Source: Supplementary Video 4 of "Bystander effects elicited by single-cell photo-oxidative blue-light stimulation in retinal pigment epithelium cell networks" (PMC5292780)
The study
The authors use a 488 nm laser spot to cause photo-oxidative stress in one cell of a confluent monolayer of ARPE-19 cells (human retinal pigment epithelium line), and image the stimulated cell and its neighbours live, with and without drugs that block gap junctions.

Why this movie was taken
The text cites Video 4 for monolayers imaged after a 5 min washout of a gap junction blocker (18-β-glycyrrhetinic acid or 1-octanol). Nothing in the frames seen confirms the treatment, so it is unsure which blocker was used and whether this clip is the washout. Green is Fluo8 (brighter when calcium rises); magenta is TMRM, a dye held in mitochondria according to their membrane potential. One panel, spinning disk confocal, ×60 lens. In this protocol a 0.32 µm spot is aimed at the mitochondrial network of a central cell, with 20 ms flashes at 1 Hz and 10% laser power. Frame interval and scale are not given, and no clock is seen.

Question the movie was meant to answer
Under this condition, do calcium and mitochondrial signals change in the stimulated cell and in surrounding cells, and if so where and when?

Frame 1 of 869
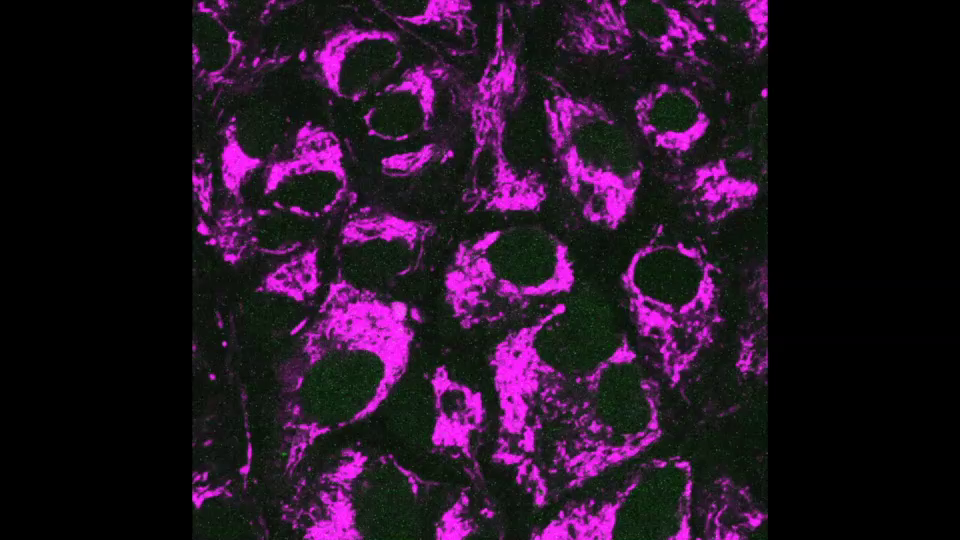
This is a confluent layer of ARPE-19 cells, held at rest by pumps that keep cytosolic calcium near 100 nM while respiring mitochondria maintain a voltage across their inner membrane. That voltage holds TMRM, which here fills dense mitochondrial networks wrapped around or capping the nuclei, with thinner filaments reaching into the periphery, so mitochondria are energised in essentially every cell in view. The signal is saturated in much of the densest networks, so a small drop in potential there could go unseen. Fluo8 is faint throughout and slightly clearer over the nuclei, where the dye enters but mitochondria do not. No cell stands out as calcium-active, as expected at rest; the one exception is a small body at the edge of a large neighbour, already bright in both channels, which is more likely a single organelle than a cell-wide signal.

The experiment will flash 488 nm light onto the mitochondria of one central cell, perhaps the one in the close-up. Flavins and other mitochondrial chromophores probably absorb it and generate reactive oxygen species, which can depolarise mitochondria and release calcium from stores. Neighbours could then respond through gap junctions, which pass calcium and IP3, or through released ATP acting on purinergic receptors. If this is the blocker washout, the junctions may be regaining conductance, but the frame cannot show that. Nothing yet marks a stimulated cell, so this is the baseline for both signals.

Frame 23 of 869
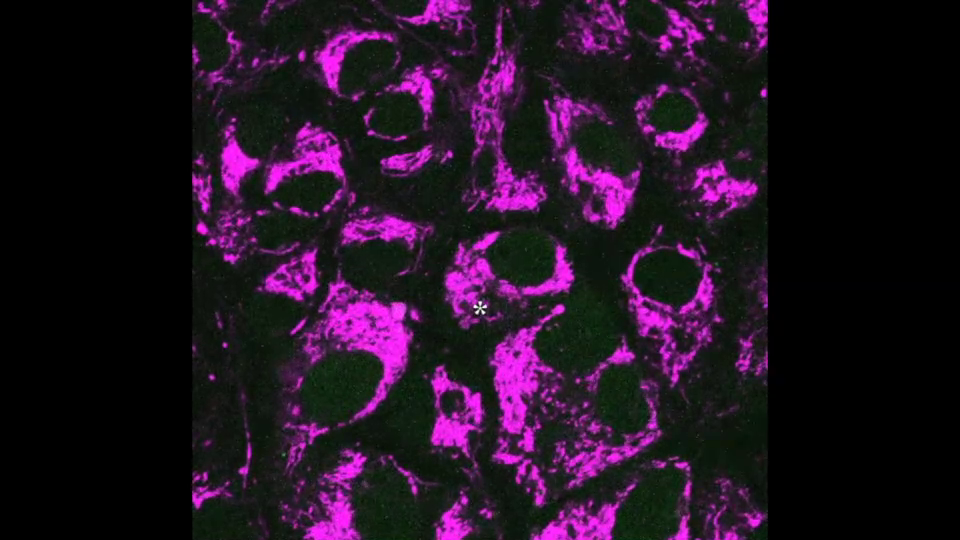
The monolayer is still at rest, but the target is now identified: an asterisk fades in over the looser perinuclear mitochondria of a central cell, presumably where the 488 nm spot is aimed. The mark may be only an annotation, so it does not prove that flashing has begun.

That cell's mitochondria still hold TMRM right up to the mark, and its Fluo8 stays as faint as its neighbours'. There is therefore no visible depolarisation or calcium release, even locally. Fluo8 looks slightly smoother and dimmer across the whole field, more likely bleaching or video compression than every cell lowering its calcium together.

If flashes are already arriving, glutathione and peroxidases are probably still coping with the oxidants, since each 20 ms pulse reaches only a tiny part of the network. With no calcium rise in the target, there is nothing yet to relay. The mitochondrial networks also keep their shape, with no fragmentation or swelling.

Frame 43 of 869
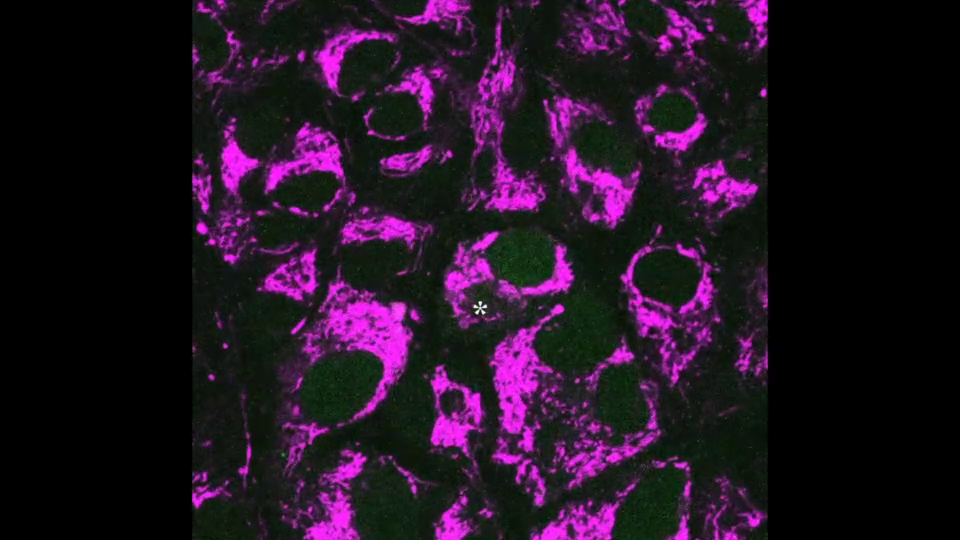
The targeted cell has begun to respond, in its mitochondria and its calcium almost together. Beside the mark, distinct TMRM filaments blur into a faint haze, with signal at the inner edge of the network falling by about a fifth over the interval, while the dense network around the rest of the nucleus stays bright. Those organelles have probably depolarised and let TMRM spill into the cytosol, although local bleaching by the spot could add to the loss. This suggests that flashes are now arriving.

The cell's Fluo8 starts to rise within a few frames of the first TMRM loss, so the movie does not settle which comes first. It climbs gradually and then faster, most visibly over the nucleus, where calcium enters through nuclear pores and no mitochondrial signal masks the dye. The ramp looks more like a leak outpacing the calcium pumps than an explosive store release. Oxidants probably sensitise IP3 or ryanodine receptors, inhibit SERCA, or open membrane channels, and the failing mitochondria may also give up calcium; the frames cannot separate these.

Adjacent cells show no comparable calcium rise and keep their TMRM, so nothing has visibly spread yet.

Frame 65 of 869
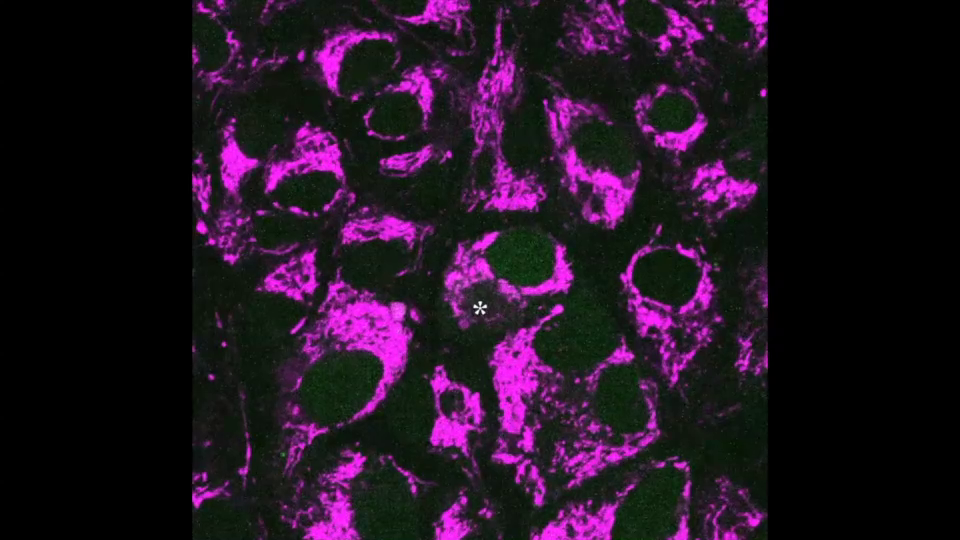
The targeted cell's calcium passes its peak and begins to fall, while mitochondrial failure creeps outward from the illuminated site. Nuclear Fluo8 rises a little further, peaks near frame 51, and by the end of the interval has lost about a third of its rise, still clearly above its own resting level. The rise is therefore a transient and not a held plateau. SERCA and plasma-membrane pumps have probably caught up with a waning source, although the beam could also be bleaching Fluo8 as the dye diffuses through this one cell.

Around the mark, the TMRM-poor patch widens as filaments along its outer edge thin and fade into haze, leaving a few rounded remnants. The mitochondria lining the edge of that patch now begin to stand out in the Fluo8 channel. They may be taking up part of the released calcium through the uniporter, with Fluo8 trapped inside them reporting it, though oxidised-flavin autofluorescence would look similar. Repeated flashes at one spot probably extend the damage through diffusing oxidants or through the connected network. The mitochondria capping the nucleus keep their TMRM, so the cell has not lost potential globally.

Adjacent cells show neither a calcium rise nor TMRM loss. Either the signal is still too weak to relay, or coupling is poor; the frames cannot tell which.

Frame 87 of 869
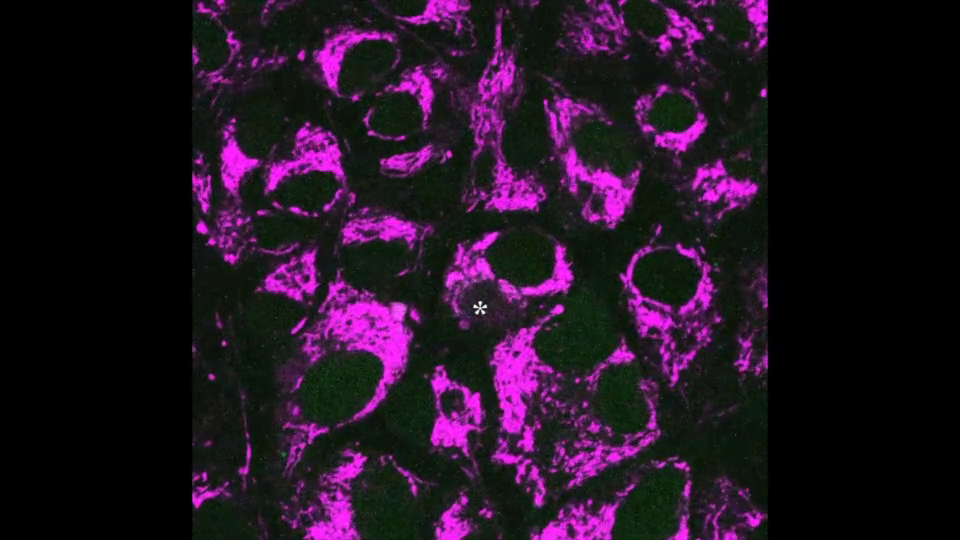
The targeted cell's calcium signal returns to rest while its mitochondrial damage keeps growing. Nuclear Fluo8 falls steadily over the interval to slightly below its own starting level and into the range of its neighbours' nuclei, so the first response was a single, low, transient rise. SERCA and plasma-membrane pumps have probably overtaken a source that is waning, such as partly emptied stores or receptors that have desensitised. The 488 nm spot could also bleach Fluo8 in this cell alone, since the dye diffuses through the beam, and a fall below rest fits that, so some of the decline may not be calcium.

Around the mark, the TMRM-poor patch becomes more complete: signal beside the mark drops by roughly a further fifth as the filaments along its outer rim dissolve into haze. The mitochondria bordering the patch stay brighter in the Fluo8 channel than the nucleus does, so their signal is not simply following the cytosol. Those capping the nucleus stay energised and could still supply ATP to the pumps. Local depolarisation therefore does not, by itself, keep calcium high.

Neighbours show no calcium rise or TMRM loss, so this modest transient had no visible bystander effect.

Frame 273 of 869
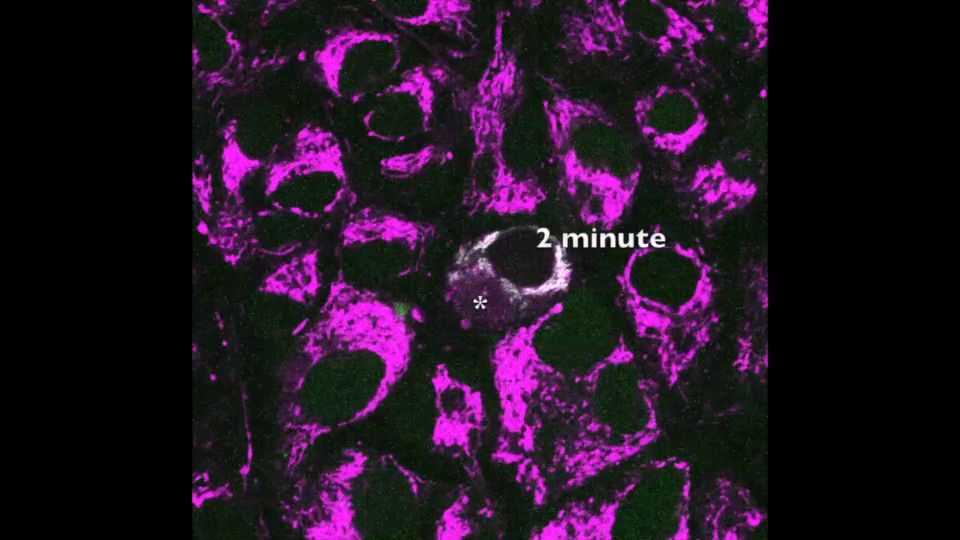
The stimulated cell's injury now spreads from the illuminated patch through its whole mitochondrial network, with the on-screen label reaching 2 minutes. Strong Fluo8-channel signal builds first in the mitochondria bordering the mark, then around the nucleus to its far side roughly 50 frames later. They have probably taken up calcium through the uniporter, reported by Fluo8 trapped inside them, though oxidised-flavin autofluorescence or a TMRM photoproduct could contribute. The gain begins while these organelles still hold TMRM, so they are not yet fully depolarised.

TMRM next brightens briefly in the far mitochondria and appears as haze in the cytosol and nucleus, then starts to fall. In neurons, TMRM is partly quenched when packed in mitochondria and brightens on release (PMC3587568), so this probably marks the onset of depolarisation, possibly through permeability transition.

Nuclear Fluo8 drops early in the interval to about the level of the gaps between cells and then stays flat. The cell has probably lost usable cytosolic dye, by bleaching in the beam or leakage, so the nucleus can no longer report calcium.

The small body at one neighbour's edge, bright in the Fluo8 channel from the start, loses most of its TMRM and gains more Fluo8-channel signal, perhaps from stray light or local stress. Otherwise neighbours keep their TMRM and show no calcium rise, so no bystander wave is evident here.

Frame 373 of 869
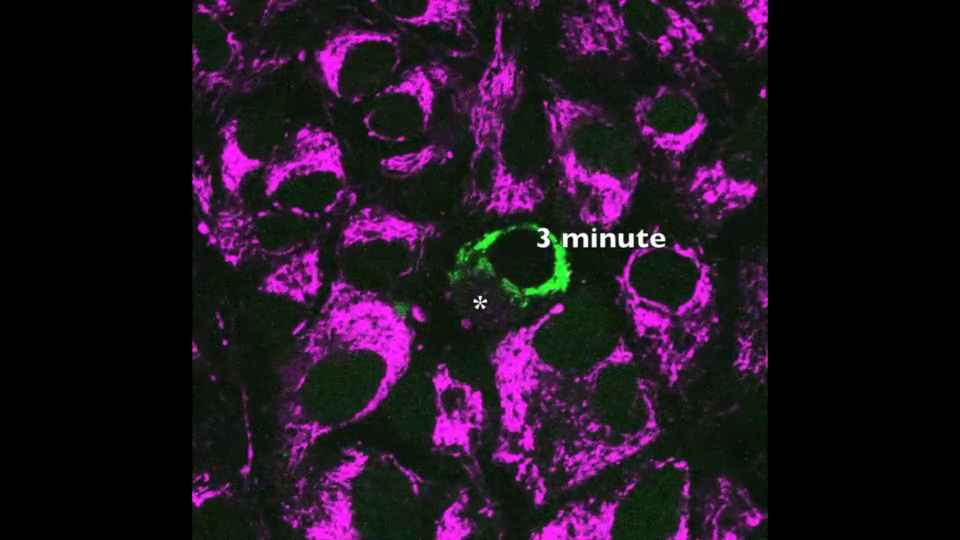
The stimulated cell has now lost mitochondrial potential throughout its visible network. TMRM drains steadily from the mitochondria capping the nucleus, with filaments nearest the mark clearing first and the thick far side last. The haze around the mark also dims, so freed dye is probably leaving the cell or bleaching. Repeated oxidant production has probably overwhelmed respiration or made the inner membrane leaky.

The same organelles stay bright in the Fluo8 channel and keep their outline. A full, lasting permeability transition should let trapped dye and calcium escape, so this weakens that earlier suggestion. Calcium may be held as phosphate complexes, or oxidised-flavin autofluorescence may explain the signal. Release from quenching by TMRM could add to the late gain on the far side, but most of the gain came before TMRM left. The nucleus stays dark, which is uninformative now that it has lost its dye.

The first sign of trouble outside the target appears in the elongated neighbour bordering its nucleus. Mitochondria on the side facing the target lose about 15% of their TMRM, while those farther away in the same cell keep theirs. Oxidants or another diffusible factor may be crossing a short distance, or scattered light may reach that side; slight movement out of the focal plane would look similar. Other neighbours stay energised, and none raises calcium.

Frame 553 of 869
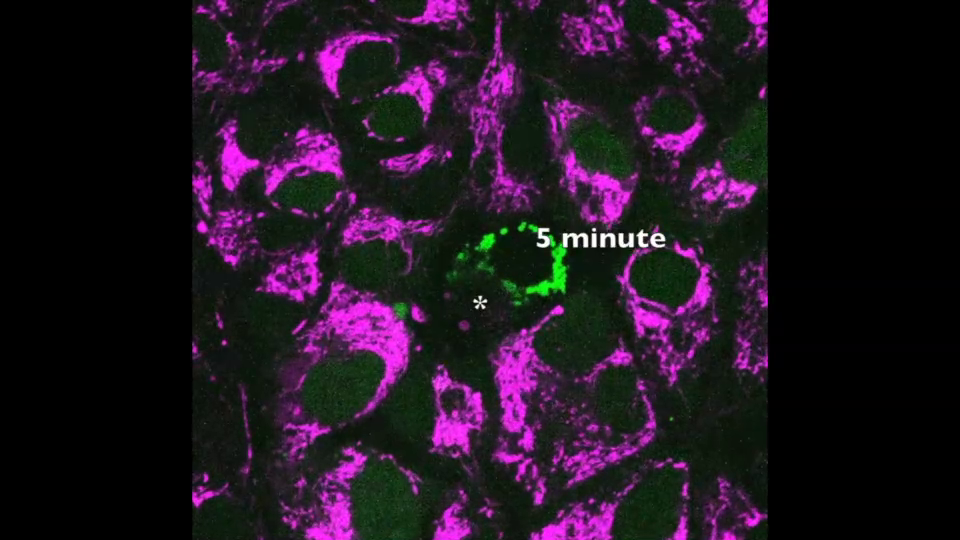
The surrounding monolayer has begun calcium signalling, so the quiet reported earlier was a delay rather than a lasting absence. About half a minute after the 4-minute label, a cell at the field's far edge raises its Fluo8 abruptly and oscillates, with four peaks about 9 s apart by the labels. A slender cell follows, then around the 5-minute label most others, each with one rise and fall. Start times increase with distance from the edge cell and not from the target, so this looks like a wave entering from that side, relayed perhaps by ATP or coupling; in ARPE-19, gap junctions and a secreted ligand both carry such waves (PMC4466493). The target need not be its source. Two nuclei bordering the target show almost no rise.

Just before the wave, mitochondria of an adjacent cell brighten for an instant, then lose about a quarter of their TMRM into a cytosolic and nuclear haze, and regain it after about 23 s, with no calcium change. This is a reversible depolarisation; in myotubes, illuminated TMRM triggers such flickers through the permeability pore (PMC4244163).

The stimulated cell's mitochondria break from a continuous ring into rounded beads, consistent with fission or swelling after energy loss, while keeping their Fluo8-channel signal. In the bordering neighbour, target-facing filaments lose nearly half their remaining TMRM while its distant ones stay unchanged, which favours local depolarisation over general focus drift.

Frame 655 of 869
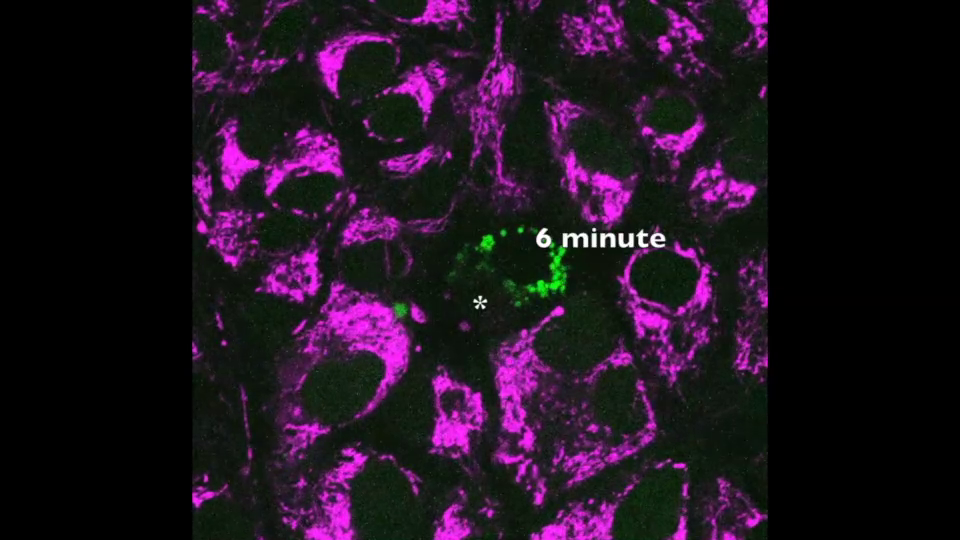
The surrounding monolayer is bringing its calcium back down as the wave finishes crossing it. The cell at the far edge, which fired first, and those near it lose their nuclear Fluo8 early. The cells farthest from it on the opposite side are the last to brighten, after the 5-minute label, and then fade. Several cells that had already recovered show a second, much smaller rise shortly before or at the 6-minute label, so stores had probably refilled enough for a weak further release. By the end of the interval nearly all nuclei are back at rest; SERCA and plasma-membrane pumps in these still-energised cells have probably cleared the calcium. The sequence runs across the field from the edge and does not radiate from the target, so its trigger remains unresolved.

The stimulated cell's mitochondria round up further into separate beads and slowly lose Fluo8-channel signal, fastest near the mark, with no return of TMRM. Matrix calcium or dye may be leaking out, or the signal bleaching, while the organelles stay swollen or fragmented.

TMRM loss in neighbours now forms a narrow zone around the target. In the elongated neighbour bordering its nucleus, facing filaments fade further into haze; in two other adjacent cells the facing side also dims, in one partly because filaments thin and shift. Mitochondria about two cell widths away hold their TMRM, which favours a short-range effect of the target over general focus drift or bleaching.

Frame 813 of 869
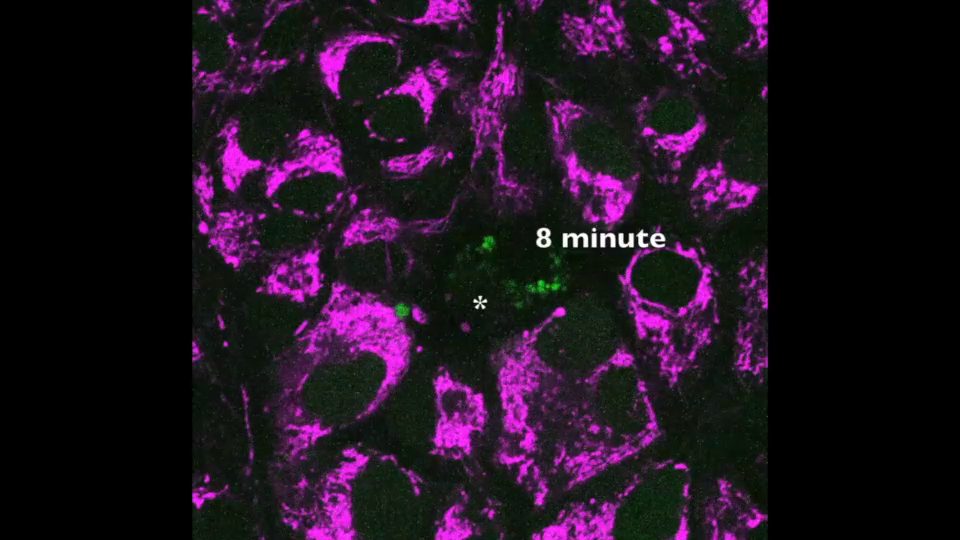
The stimulated cell's dead-end mitochondria are now losing the Fluo8-channel signal they kept after depolarising. The beads capping the nucleus dim steadily, those along its upper side nearly vanish, and mainly one small cluster beside the nucleus and a spot on the opposite side persist. TMRM does not return, so eight minutes by the label bring no recovery of potential. Their membranes are probably becoming leaky and releasing trapped dye or calcium, though bleaching could look the same. The small TMRM-poor body at the adjacent cell's edge holds its signal, which argues against uniform imaging bleach, unless its fluorophore differs. The nucleus stays dark, but having lost its dye it cannot exclude a calcium change.

The neighbours remain quiet, with no new calcium wave, and most keep their TMRM networks. The narrow zone of mitochondrial stress around the target persists but shifts. In the elongated neighbour bordering the nucleus, facing filaments reach their lowest TMRM mid-interval and then regain a little, as do those of a second adjacent cell, so part of the loss is reversible or due to movement in and out of focus. In the adjacent cell whose thin process reaches the target, facing filaments lose about a sixth more TMRM and turn hazy while the other side of the same network does not, which suggests local depolarisation there. Severe injury still stays confined to the target.

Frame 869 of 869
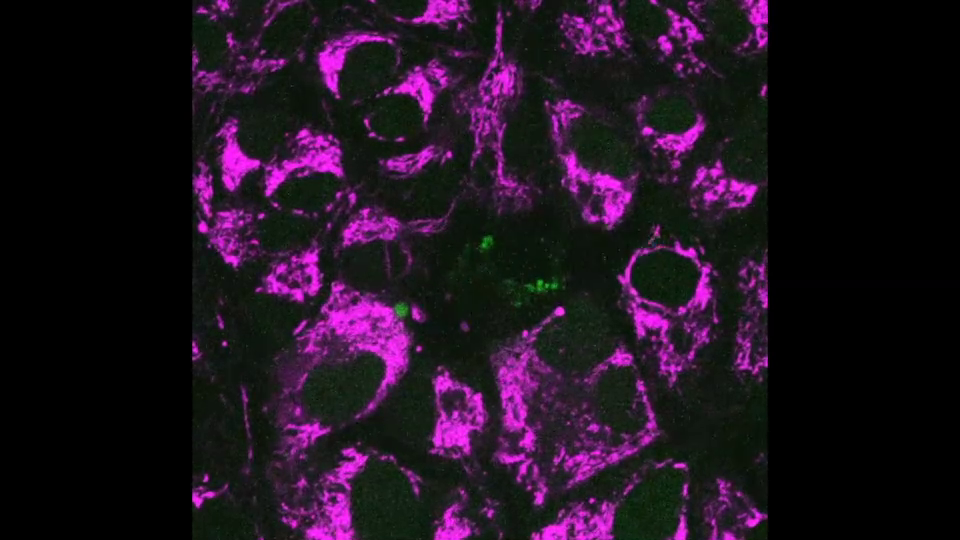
The stimulated cell ends the movie without recovering. Its few surviving mitochondrial beads keep dimming slowly in the Fluo8 channel, and no TMRM returns, even beneath the mark once it fades. The body at the adjacent cell's edge now dims too, by about a tenth, which weakens my earlier argument against imaging bleach; leakage of trapped dye or calcium and bleaching both remain possible.

The monolayer around it stays quiet, with no new nuclear calcium rise and energised networks in most cells. Facing filaments in two adjacent cells regain a little TMRM but stay well below their starting level. In the cell with the process, the facing side is slightly hazier, but over this interval the change matches that of its far side, so it is too small to separate from focus.

Overall, local light damage gave the target a brief calcium rise, followed by cell-wide, apparently irreversible depolarisation. Neighbours next to it lost TMRM mainly on the facing side, partly reversibly, which is the clearest candidate for a bystander effect here. The calcium wave near 5 minutes started in a distant edge cell, so it may not come from the target; with the treatment unconfirmed, gap junctions, ATP and spontaneous activity stay unresolved.

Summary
Confluent RPE cells keep cytosolic calcium low with pumps and hold TMRM in mitochondria by respiration-driven voltage. From about frame 25, mitochondria beside the target mark lost TMRM and the cell's calcium rose, almost together. The rise was modest, peaked near frame 51 and was back at rest by frame 87; nuclear Fluo8 then fell to the level of the gaps between cells, so dye was probably bleached or lost. Fluo8-channel signal spread through the mitochondria from the mark to the far side of the nucleus (frames 100–273). TMRM brightened briefly, then drained from the whole visible network by frame 373. Photo-generated oxidants probably drove this, but the movie does not measure them. The mitochondria rounded into beads by frame 553, then dimmed without regaining TMRM to the end.

Neighbours had no calcium response until frame 487, when a distant cell at the field's edge began oscillating. A wave of single rises then crossed much of the field and was largely over by frame 655. From about frame 300, mitochondria in adjacent cells dimmed on the side facing the target, while most of the monolayer stayed energised.

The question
The movie answers this partly. In the stimulated cell the answer is clear: calcium rises briefly (frames 25–87), and TMRM loss starts at the mark and becomes cell-wide (by frame 373) without recovery (frame 869).

Surrounding cells also change, but late. Calcium rises spread between frames 487 and about 620 in an order that follows distance from the edge cell and not from the target. They came more than 400 frames after the target's transient, so a causal link is unproven. TMRM loss is limited to a narrow zone bordering the target. In the paper's Supplementary Video 3, which has the same two-channel view, an adjacent nucleus brightens about 25–30 frames after the target and others follow; no such early spread appears here. Because neither clip states its treatment and playback speeds may differ, this contrast cannot show whether washout restored gap junction signalling. The minute labels come every 87 frames or so, but counting back puts zero near frame 94, after the response began, so absolute times are uncertain.

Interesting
1. The target's mitochondria gain Fluo8-channel signal well before they lose TMRM and keep it for minutes afterwards. They may retain calcium as phosphate, or this may be flavin autofluorescence. The early gain makes loss of TMRM quenching an unlikely main cause. I am sure of the signal, unsure of its source. Test by stimulating cells without Fluo8 or without TMRM, using a matrix calcium sensor and blocking the uniporter.

2. The neighbour bordering the target's nucleus loses most TMRM from its facing mitochondria (about three quarters by frame 721, then slightly recovering), starting near frame 300, long before the calcium wave. Its distant mitochondria do not change, and two other adjacent cells show the same asymmetry. It could mean local oxidant spread; confidence is moderate, since scattered light, local focus or mitochondrial movement could contribute. Test with z-stacks, extracellular catalase and gap junction blockers.

3. One adjacent cell suddenly loses about a quarter of its mitochondrial TMRM at frame 467 and regains it by about frame 501, with no calcium change. I am confident of the event; a brief opening of the permeability pore is a guess. Test with cyclosporin A, with and without stimulation.

4. A rounded body at one neighbour's edge, brightest in the Fluo8 channel from the first frame, loses TMRM by frame 273 and brightens further. It may be one failing mitochondrion or a lysosome; confidence is low. Test with matrix and lysosomal markers.

